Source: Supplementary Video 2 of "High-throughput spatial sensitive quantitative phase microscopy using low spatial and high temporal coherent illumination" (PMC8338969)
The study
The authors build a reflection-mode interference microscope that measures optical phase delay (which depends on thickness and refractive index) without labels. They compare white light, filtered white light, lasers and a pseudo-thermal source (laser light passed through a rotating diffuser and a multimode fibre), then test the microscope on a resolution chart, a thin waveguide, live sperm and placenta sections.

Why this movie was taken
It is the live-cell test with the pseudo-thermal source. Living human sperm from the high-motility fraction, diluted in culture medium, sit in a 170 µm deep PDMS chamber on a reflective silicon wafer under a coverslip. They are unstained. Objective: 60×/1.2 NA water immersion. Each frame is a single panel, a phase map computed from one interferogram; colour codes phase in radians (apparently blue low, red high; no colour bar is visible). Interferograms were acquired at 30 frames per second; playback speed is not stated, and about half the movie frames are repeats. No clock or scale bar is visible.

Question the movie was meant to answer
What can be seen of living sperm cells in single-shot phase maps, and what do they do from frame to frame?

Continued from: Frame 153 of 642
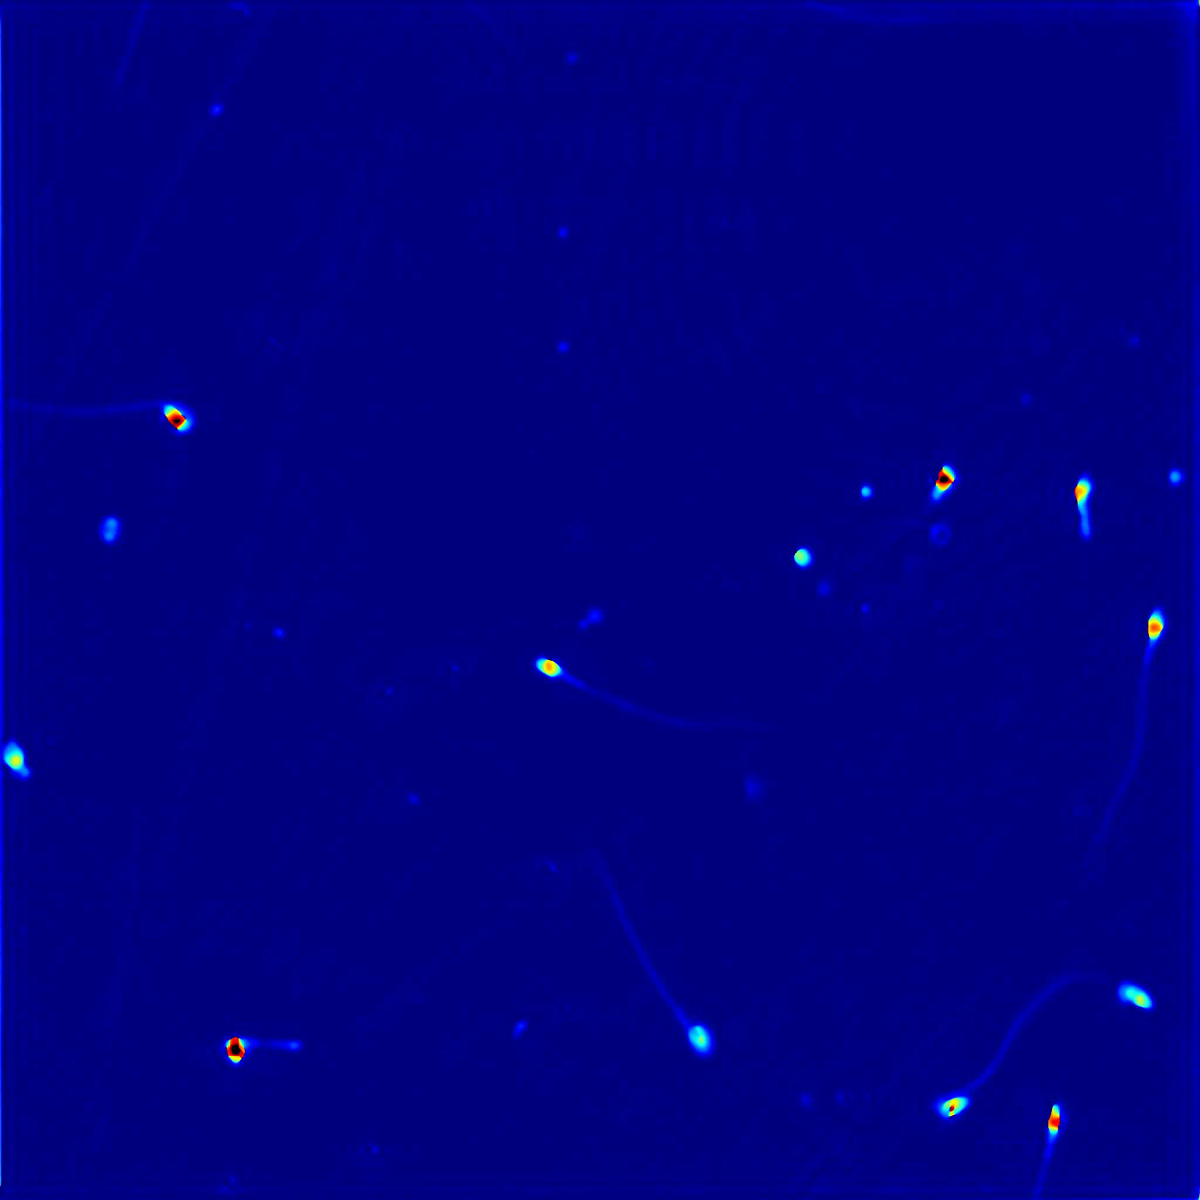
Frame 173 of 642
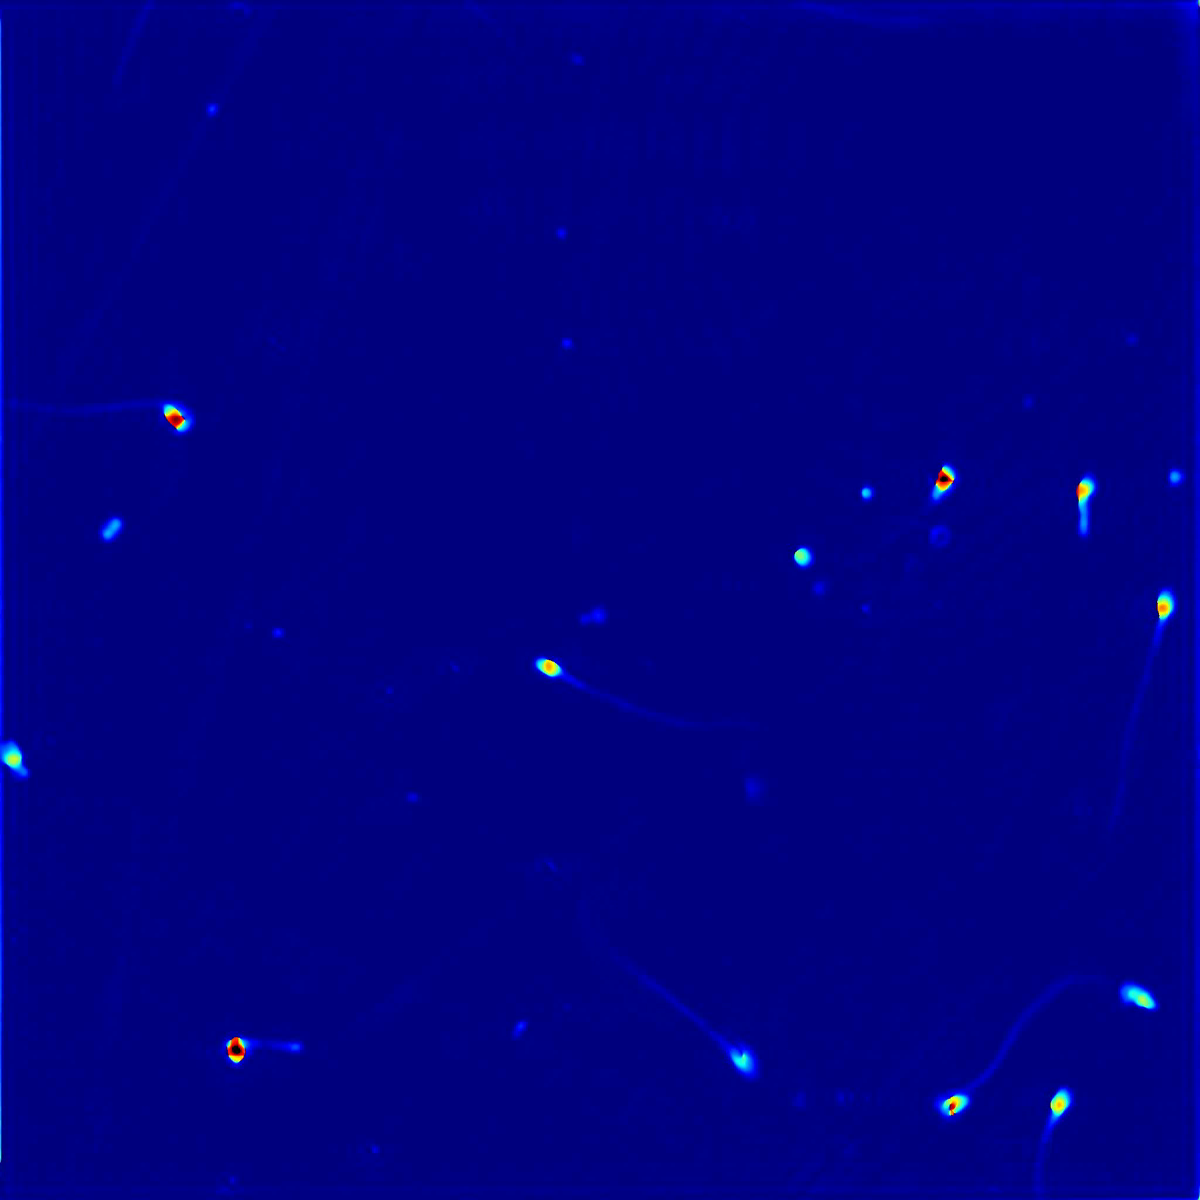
The middle sperm ends its hold and beats again, still rolling and yawing, for about one and a half head lengths of travel, a little faster than in the last interval. Its flagellum keeps the same nearly straight shape for about two more exposures while the head edges forward, then arches strongly as the head swings back. The head next flips across its path as a thin, edge-on sliver before ending broader and farther along. This sequence fits a large bend passing down the tail, with head recoil temporarily cancelling forward thrust. The near-straight tail now lies at a shallower angle, so the cell may be turning, though one beat's yaw could also explain this.

The right-hand and lower-edge sperm each advance less than one head length. Their heads break up and then recover as ovals, consistent with continued rolling through orientations that defeat phase unwrapping. The lower-edge cell's tail also gains a gentle curve, showing active bending. The neighbour and the second long-tailed cell stay still, so the swimmers' motion is their own rather than shared flow.

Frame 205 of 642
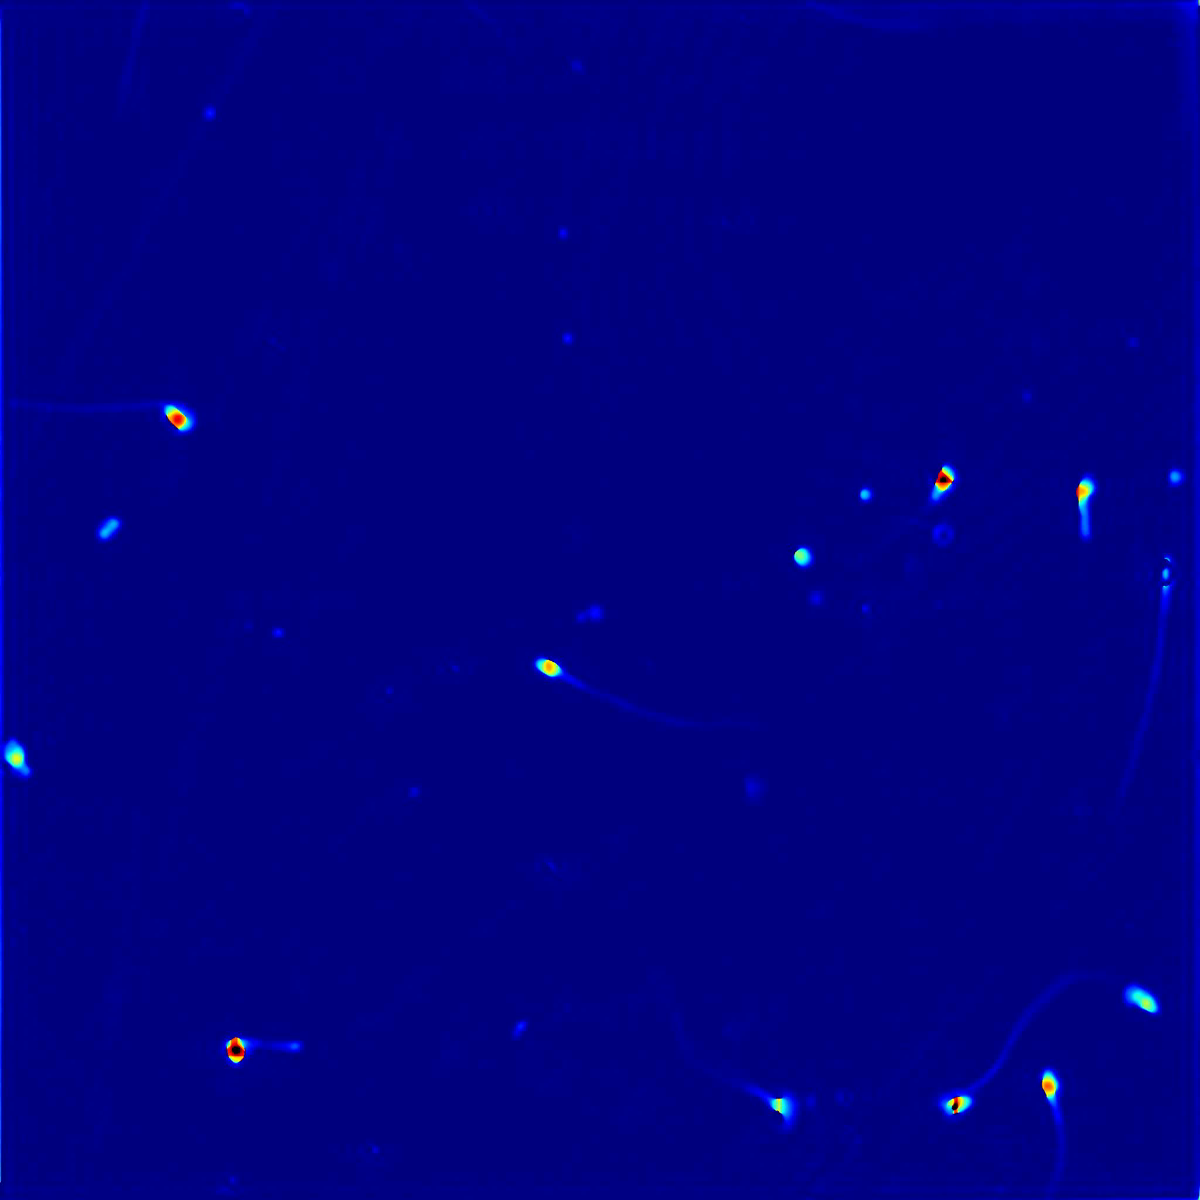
The middle sperm keeps driving itself forward by alternating bends, netting about two head lengths on the same oblique path, so the shallow tail angle in the last note was probably one beat's yaw rather than a turn. Its head first swings back across the path with almost no gain as the flagellum arches behind it, then moves forward in uneven steps, between which the flagellum briefly holds a nearly straight shape. The tail now leaves the head nearly straight but turns sharply farther back. Probably a bend begun near the midpiece has travelled tailward as dynein activity passed along the axoneme. Head delay repeatedly rises and falls, consistent with continued rolling.

The right-hand sperm gains about one head length with only a shallow tail bow; its low yaw suggests a smaller-amplitude beat. The lower-edge cell gains less than one, but its visible tail and heading swing to opposite sides, fitting alternating bends. Both heads break up and recover more than once, as before. The neighbour and second long-tailed cell stay put.

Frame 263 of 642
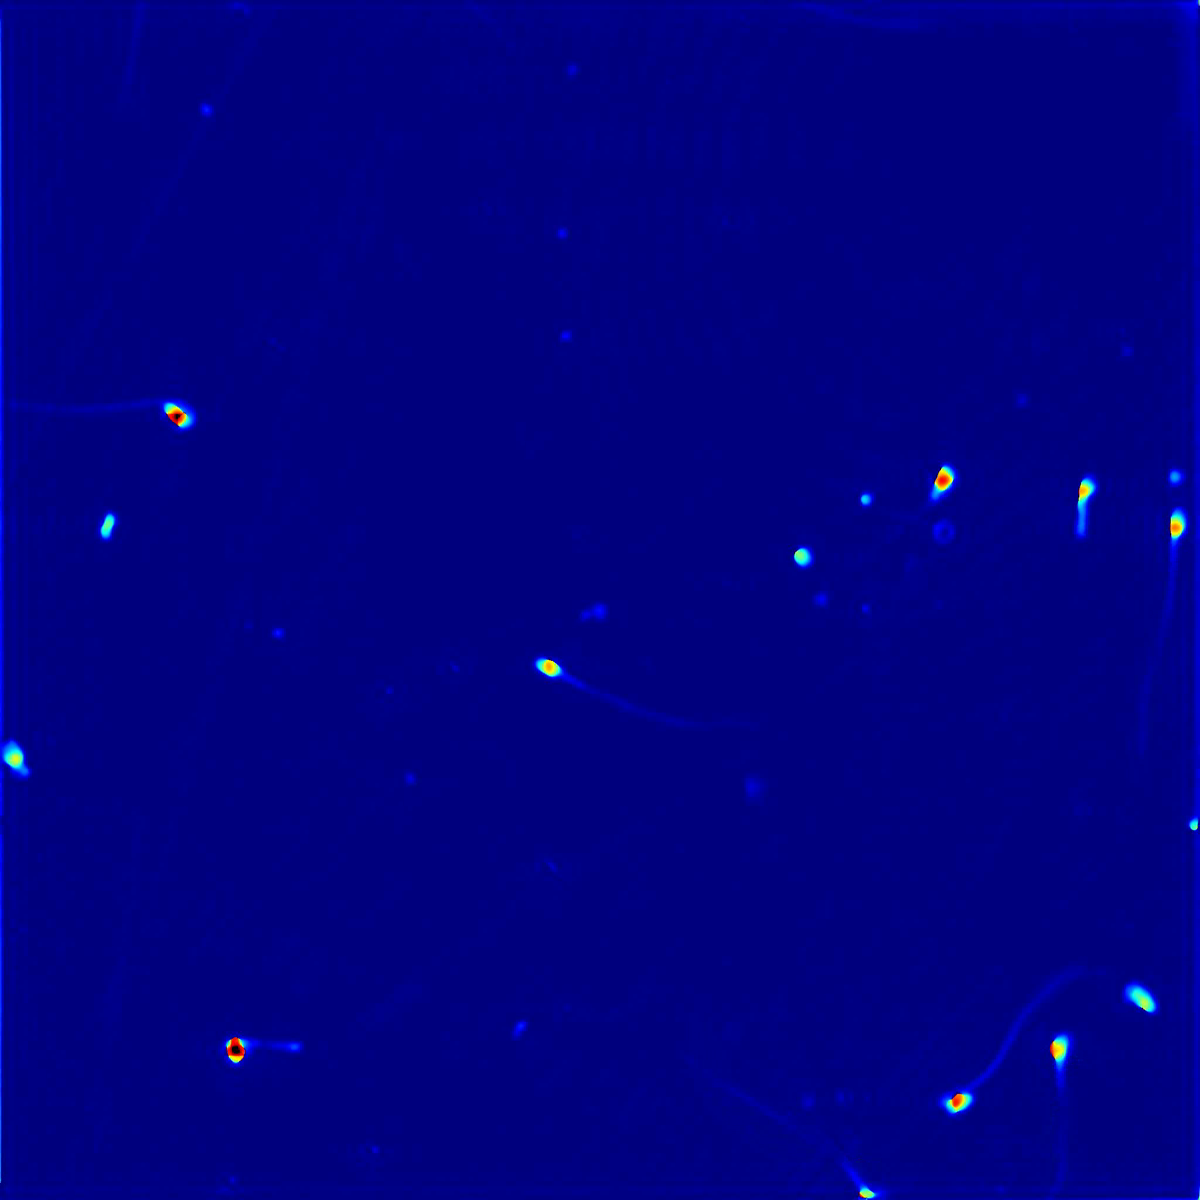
The middle sperm covers a little over three and a half head lengths and begins to leave the field on the same oblique course, at a slower pace than its best run. Progress is uneven: it gains only about one head length at first, while the flagellum flips to a broad arch and holds it for about five exposures with the head broad and low in delay. Bending then resumes through an S into an opposite arch as the head narrows to a broken sliver. The head next swings toward the lower edge and jumps ahead, before the tail straightens. A pause or slowing of dynein-driven bending probably costs the cell thrust early on, and recoil from alternating bends may oppose thrust in one phase of the beat, though sparse sampling may exaggerate the contrast.

The right-hand sperm gains well over one head length and briefly shows a shallow S, fitting a travelling wave of small amplitude. The lower-edge sperm advances slightly less; its head fragments, then recovers. A small dense body appears at the right edge, possibly another sperm entering. The neighbour and second long-tailed cell stay still.

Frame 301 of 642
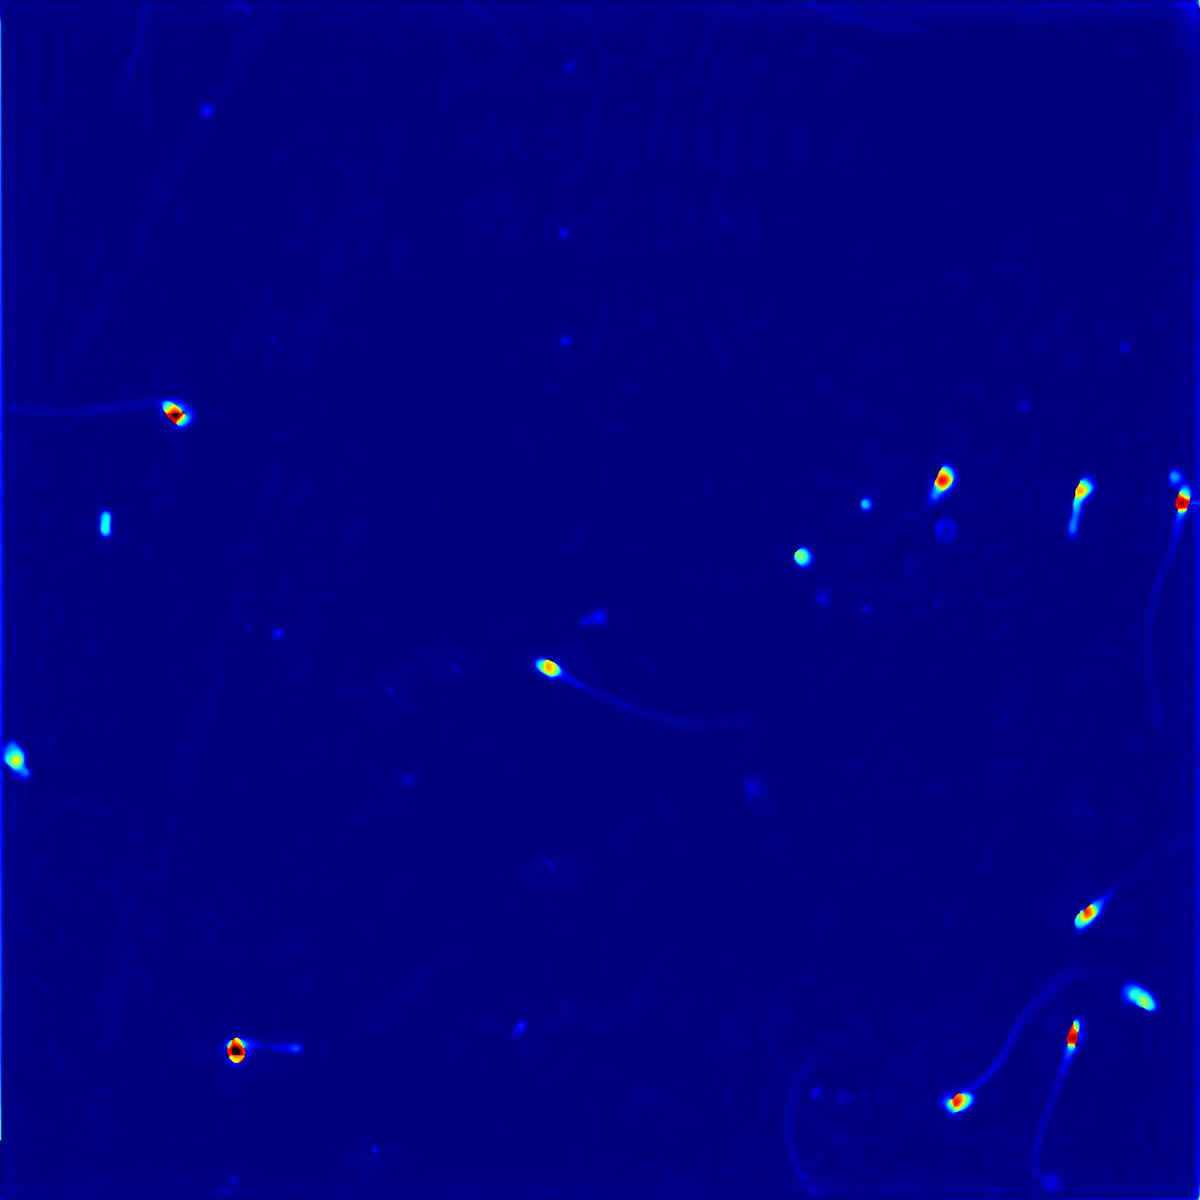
A second fast swimmer takes over as the middle sperm leaves. The dense body at the right edge is indeed a sperm: its head comes in first, covers roughly four head lengths obliquely inward and draws a faint flagellum behind it. Its progress is fairly steady, while its head swings from lying nearly along the path to steeply across it and part-way back, probably recoil from alternating flagellar bends. Delay in the head rises to a narrow peak, falls as the head broadens, fragments, then recovers, the same pattern attributed to rolling in the other swimmers. The middle sperm's head crosses the lower edge early; its trailing flagellum changes curvature as it follows, so bending continues.

The right-hand and lower-edge sperm each gain less than one head length. The right-hand cell's tail now bows more clearly, and the lower-edge cell tilts its heading as its visible tail curves; both bend actively with little advance. The neighbour and second long-tailed cell remain still.

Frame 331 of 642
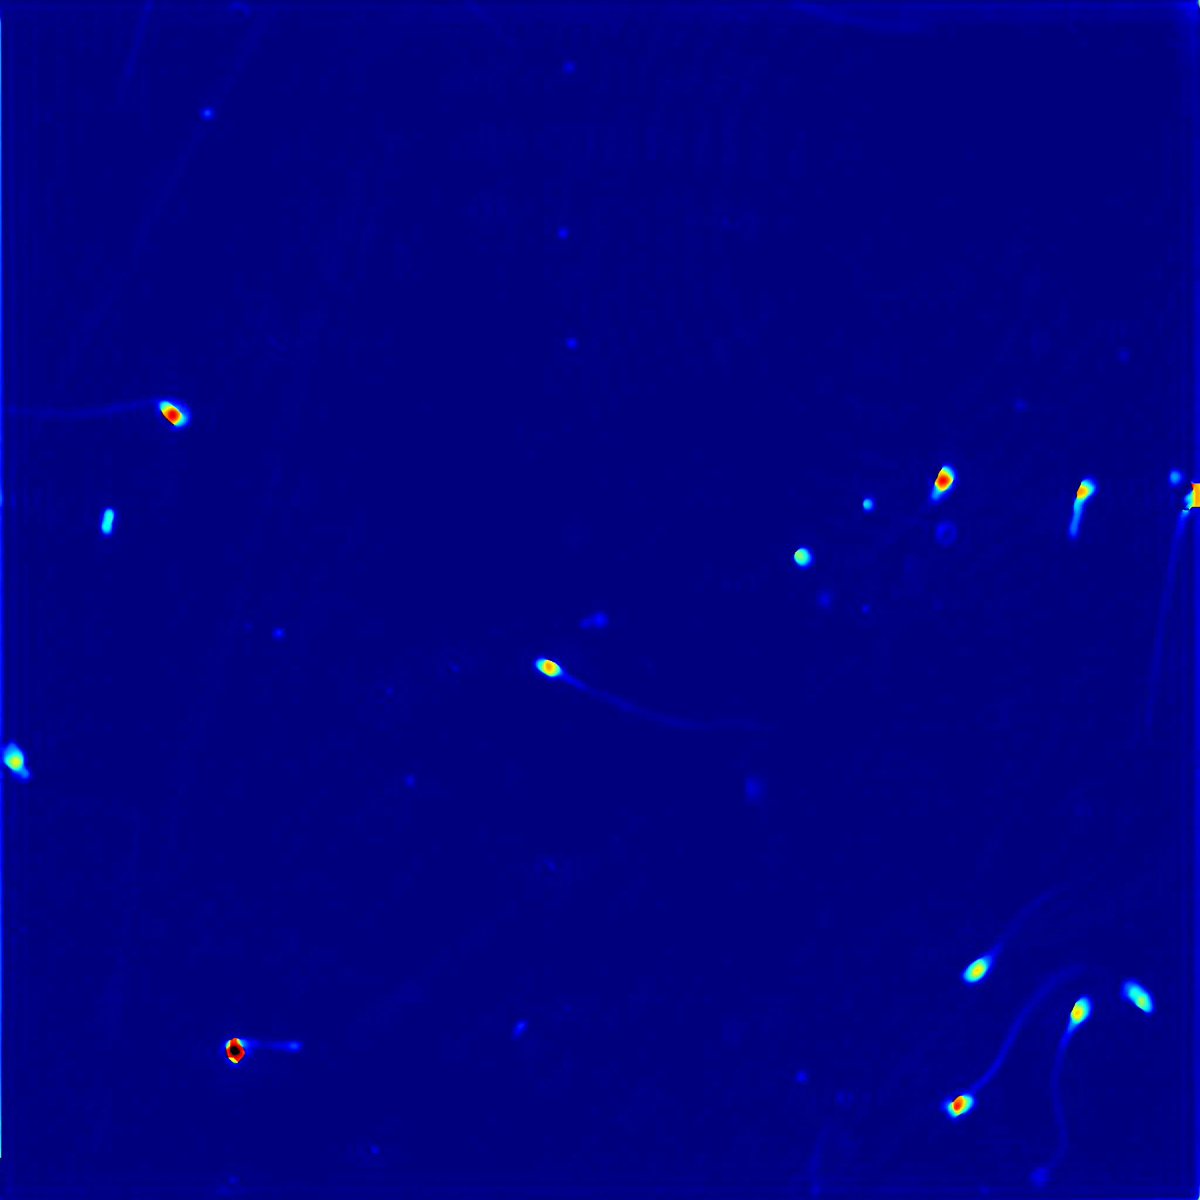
The new swimmer keeps converting its beating into travel, covering about four head lengths obliquely inward. Its head advances in a zigzag, alternating steps along and across the mean course while its axis swings to and fro, and the flagellum alternates between nearly straight and a shallow arch. Its progress is steadier than the middle sperm's, so its bends probably waste less dynein work on yaw. Its head breaks up and recovers several times before ending broad and lower in delay, consistent with further rolling. Only the end of the middle sperm's tail still shows at the lower edge.

The lower-edge sperm gains less than one head length. Its fragmented head recovers as a broad oval while its tail changes from a single bow to an S, so bending alternates without much thrust. A small dense body is now in view at the end of that tail. The right-hand sperm has nearly stalled: its tail straightens, but its head hardly moves until a late shift, where the image border corrupts its phase. It may be snagged on the small body beside it, or pressing a surface. The neighbour and second long-tailed cell remain still.

